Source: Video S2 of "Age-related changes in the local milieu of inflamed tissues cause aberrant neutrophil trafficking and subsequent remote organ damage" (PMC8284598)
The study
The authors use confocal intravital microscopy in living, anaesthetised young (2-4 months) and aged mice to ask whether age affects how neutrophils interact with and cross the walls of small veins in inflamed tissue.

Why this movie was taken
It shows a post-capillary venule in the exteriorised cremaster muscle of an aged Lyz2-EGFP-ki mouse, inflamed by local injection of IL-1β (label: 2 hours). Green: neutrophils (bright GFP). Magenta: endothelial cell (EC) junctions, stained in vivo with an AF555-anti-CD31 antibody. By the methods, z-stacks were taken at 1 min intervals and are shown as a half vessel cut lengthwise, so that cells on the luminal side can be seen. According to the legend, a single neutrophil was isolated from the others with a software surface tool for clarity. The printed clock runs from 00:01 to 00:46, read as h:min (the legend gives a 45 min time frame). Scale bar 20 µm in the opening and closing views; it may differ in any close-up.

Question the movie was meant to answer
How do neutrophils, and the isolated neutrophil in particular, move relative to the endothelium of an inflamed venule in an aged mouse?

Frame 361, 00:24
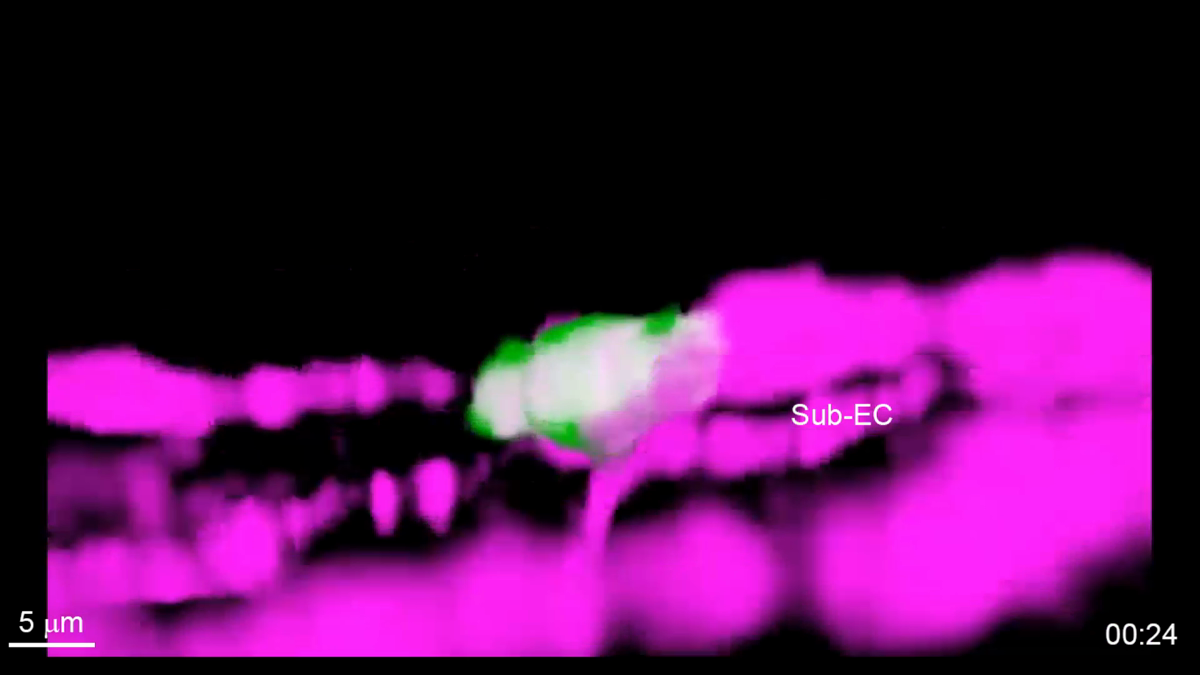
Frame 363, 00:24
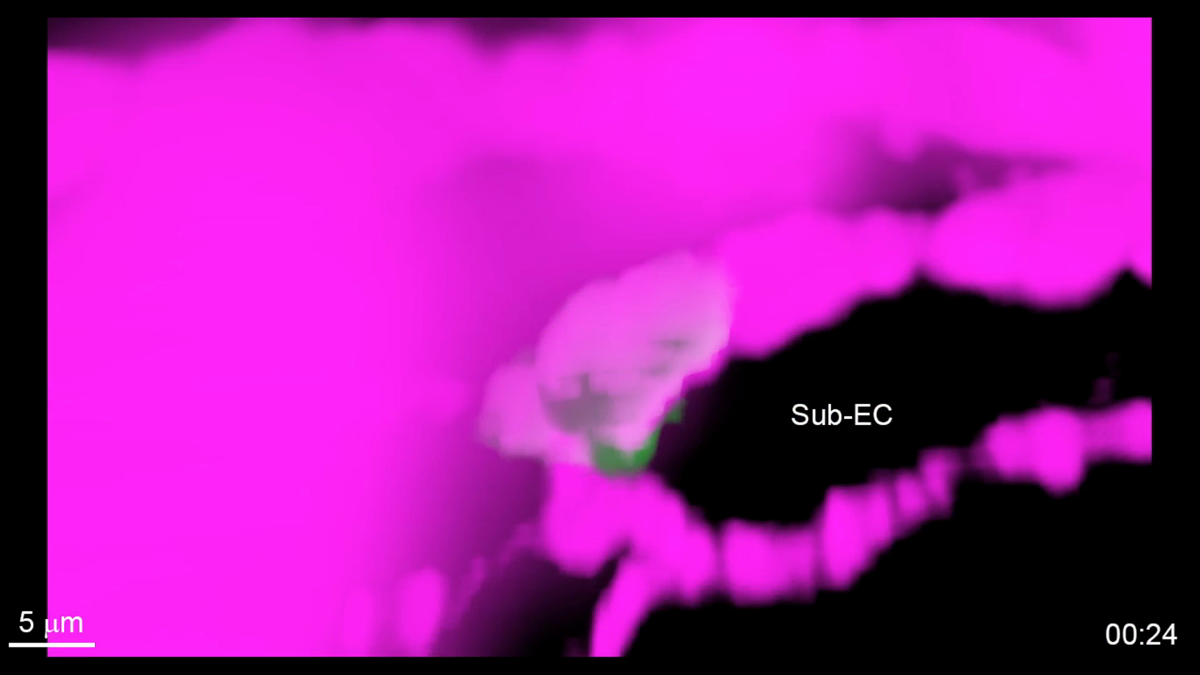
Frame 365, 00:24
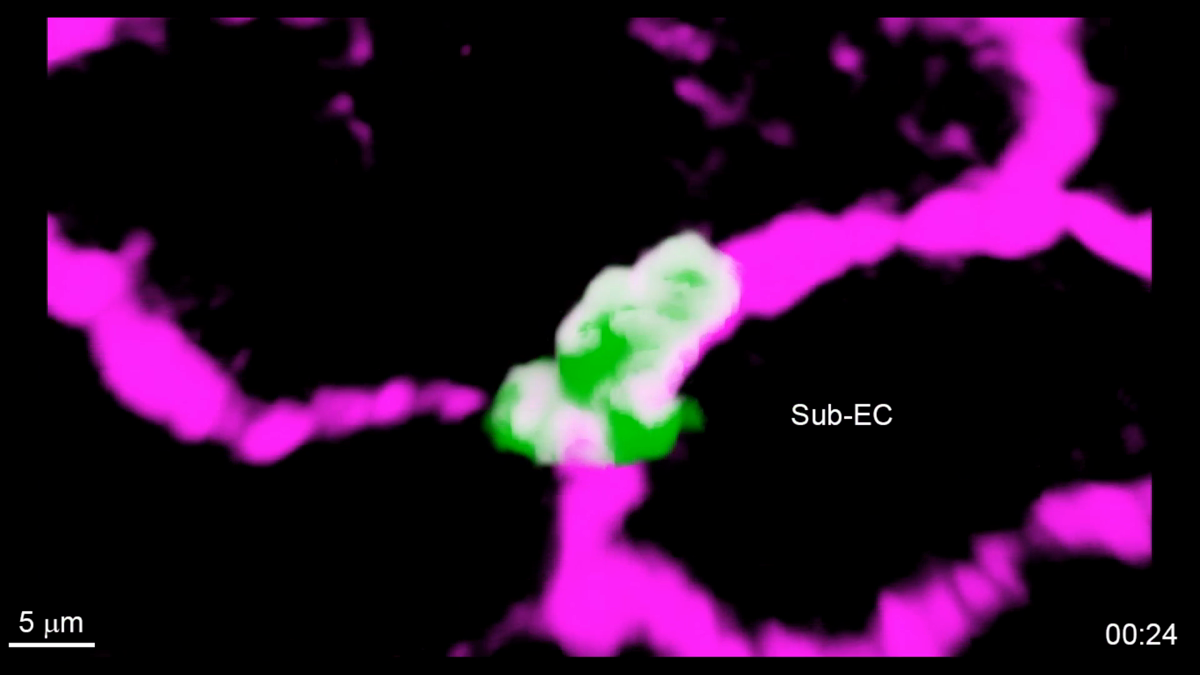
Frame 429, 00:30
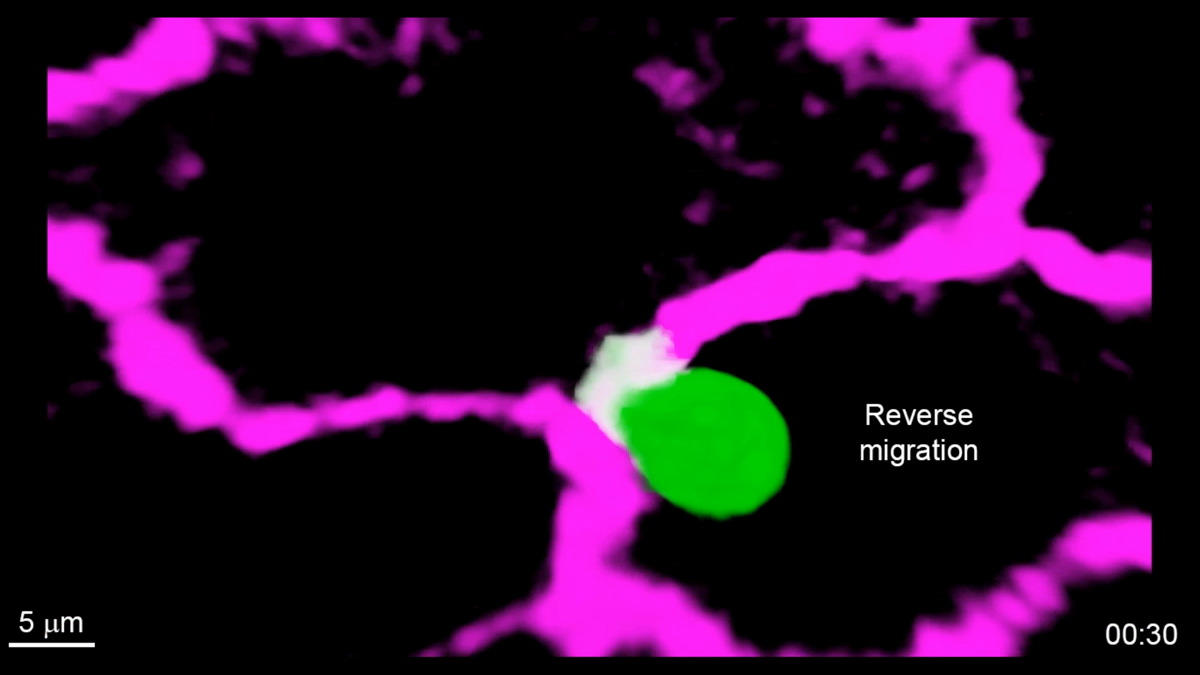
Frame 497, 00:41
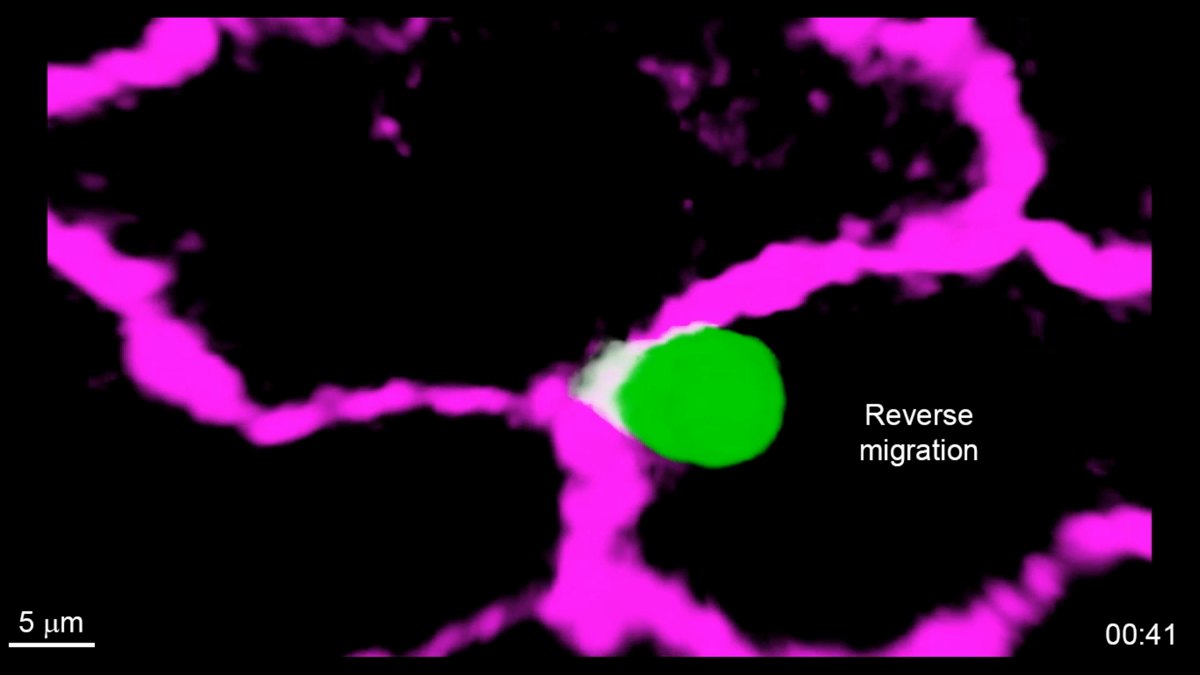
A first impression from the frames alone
The neutrophil oscillates through the junction, with two partial re-entries, instead of turning round once. Seen: after returning to a large luminal body (frames 396-429), the cell pushes a broad lobe back along the upper border as the body shrinks (frame 451, clock 00:34). It collapses to a near-round body with only a rim of CD31 overlap (frame 465, 00:35), then forms a weaker lobe (frame 479, 00:38) and retracts it (frame 493, 00:40). The reciprocal size change suggests volume moving through one opening. Inference: two competing fronts, one luminal and one sub-endothelial, with neither winning, or a rear that cannot release. Either would look like repeated decision-making, whereas 'reverse migration' usually means a single directed return. Conflicting or saturating chemokine cues in aged tissue are one possible cause, not shown here.

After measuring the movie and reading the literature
Returning neutrophil twice pushes back toward the wall
One neutrophil in an aged mouse, already backing out into a small vein, twice more spread part of its body back along the same cell-cell border within about ten minutes and pulled it in again; whether that part passed below the vessel lining was not shown.

Depth is missing: no side view covers the events, and raw volumes are not available. What follows concerns one cell and two excursions.

Reverse transendothelial migration is usually scored as one outcome: a neutrophil enters the vessel wall, turns and leaves. The first reader saw this cell go partly back twice after its return. The shape changes are real in the rendered movie, and the second is larger than reported.

The movie consists of discrete one-minute volumes. I separated the rounded luminal body from the lobe overlapping CD31 and aligned each state to the junctions. The lobe rises from about 24 to 43.5 µm² by frame 455, falls to 10.9 at 463, rises to 34.1 at 482 and falls to 17.4 at 488. The luminal body goes 64, 39, 62, then 63.5, 50, 64 µm². The lobe refills 58% and 46% of the footprint it had when labelled sub-endothelial. Both peaks persist across colour thresholds, and the junctions stay registered.

The main doubt is how the cell was isolated. Several minutes show straight, serrated upper edges, including the largest lobe at frame 455, and the last state has a flat face against which another neutrophil sits once the other cells return. Total area drops 12% at frame 463 and tends to rise with the lobe (rho 0.50, p=0.06). So the collapse may be exaggerated, and a contribution from a neighbour is not excluded. The best counter-evidence is that the luminal body shrinks and recovers also at the uncut-looking frames 449 and 482. The area anticorrelation is weak support because the two parts share one outline.

White means overlap with CD31, not depth; in Fig. 1F even the 46-minute cell has a white base. Passage below the endothelium is therefore likely but inferred. Competing fronts, a rear that cannot release, chemokine cues and an effect of age are untested.

No clear second re-extension appears in 0 of 3 other movies; each follows one chosen cell and one lasts four minutes.

The paper's legend describes protrusions into the lumen and then full return, and Fig. 1F jumps from 26 to 46 minutes. Figures 1, 2, 4 and S4 count events or durations, not reversals per cell. The nearest known result I opened is aborted TEM (PMC6303217), with one extension and retraction per cell described. What may be new is repetition after return; Woodfin 2011 was not available to check. This is a modest, single-cell refinement of a known behaviour.

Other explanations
1. Isolation artefact, making or exaggerating the cycles (about 25%). For: straight serrated edges at frames 391, 445, 457, 478, 490 and a flat cut face at the last time point; another neutrophil abuts that cut when the others are restored at frames 535-537; total drops 12% at 463; total tends to rise with the lobe. Against: cutting the lobe off does not explain disc shrinkage and recovery at 449 and 482. The straight-edge score did not track lobe size (rho -0.13, p=0.64), but it also scores smooth edges and is not a valid exclusion.
2. Luminal spreading along the border without passing below the endothelium (about 15%). White marks overlap with CD31, not depth. For: at 46 min in Fig. 1F a cell called luminal still has a white base. Against: footprint overlap with the sub-EC phase. Not excluded.
3. Motion between z-slices (about 5%). For: serrated texture and 1-2 µm jumps. Against: the junction stays registered, and the second lobe grows over three states.

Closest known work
Nearest opened: PMC6303217 (passages). Aborted TEM: a neutrophil extends a protrusion through a junction, retracts and returns to blood; rTEM also shown. Same tissue, same kind of imaging, same extend-and-retract act. Left as new: two further extend-and-retract rounds by one cell after it had largely returned.
PMC7190919 (passages): protrusion, retraction and return in LTB4 and IR; no repeated cycle in passages read.
PMC4504024 (term search): rTEM via LTB4 and elastase; no hit describing hesitant or repeated motion.
PMC8437435 and PMC9672103 (term searches): nothing equivalent in the passages returned.
Not read: Woodfin 2011, not returned by search; it may describe hesitant crossing. Novelty is limited by this.

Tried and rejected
Drift, focus or staining change as main cause: not supported (CD31 registration and area steady). Duplicated frames: each state is held for several frames and the clock sticks, but states differ. Threshold choice: both peaks persist from 70 to 170. Neighbour fused into the surface: not favoured because total area is flat during each rise, but not excluded, since total tends to rise with the lobe overall. Automatic straight-edge score: not discriminating. First segmentation run gave no output. Other-movie area traces: not usable.

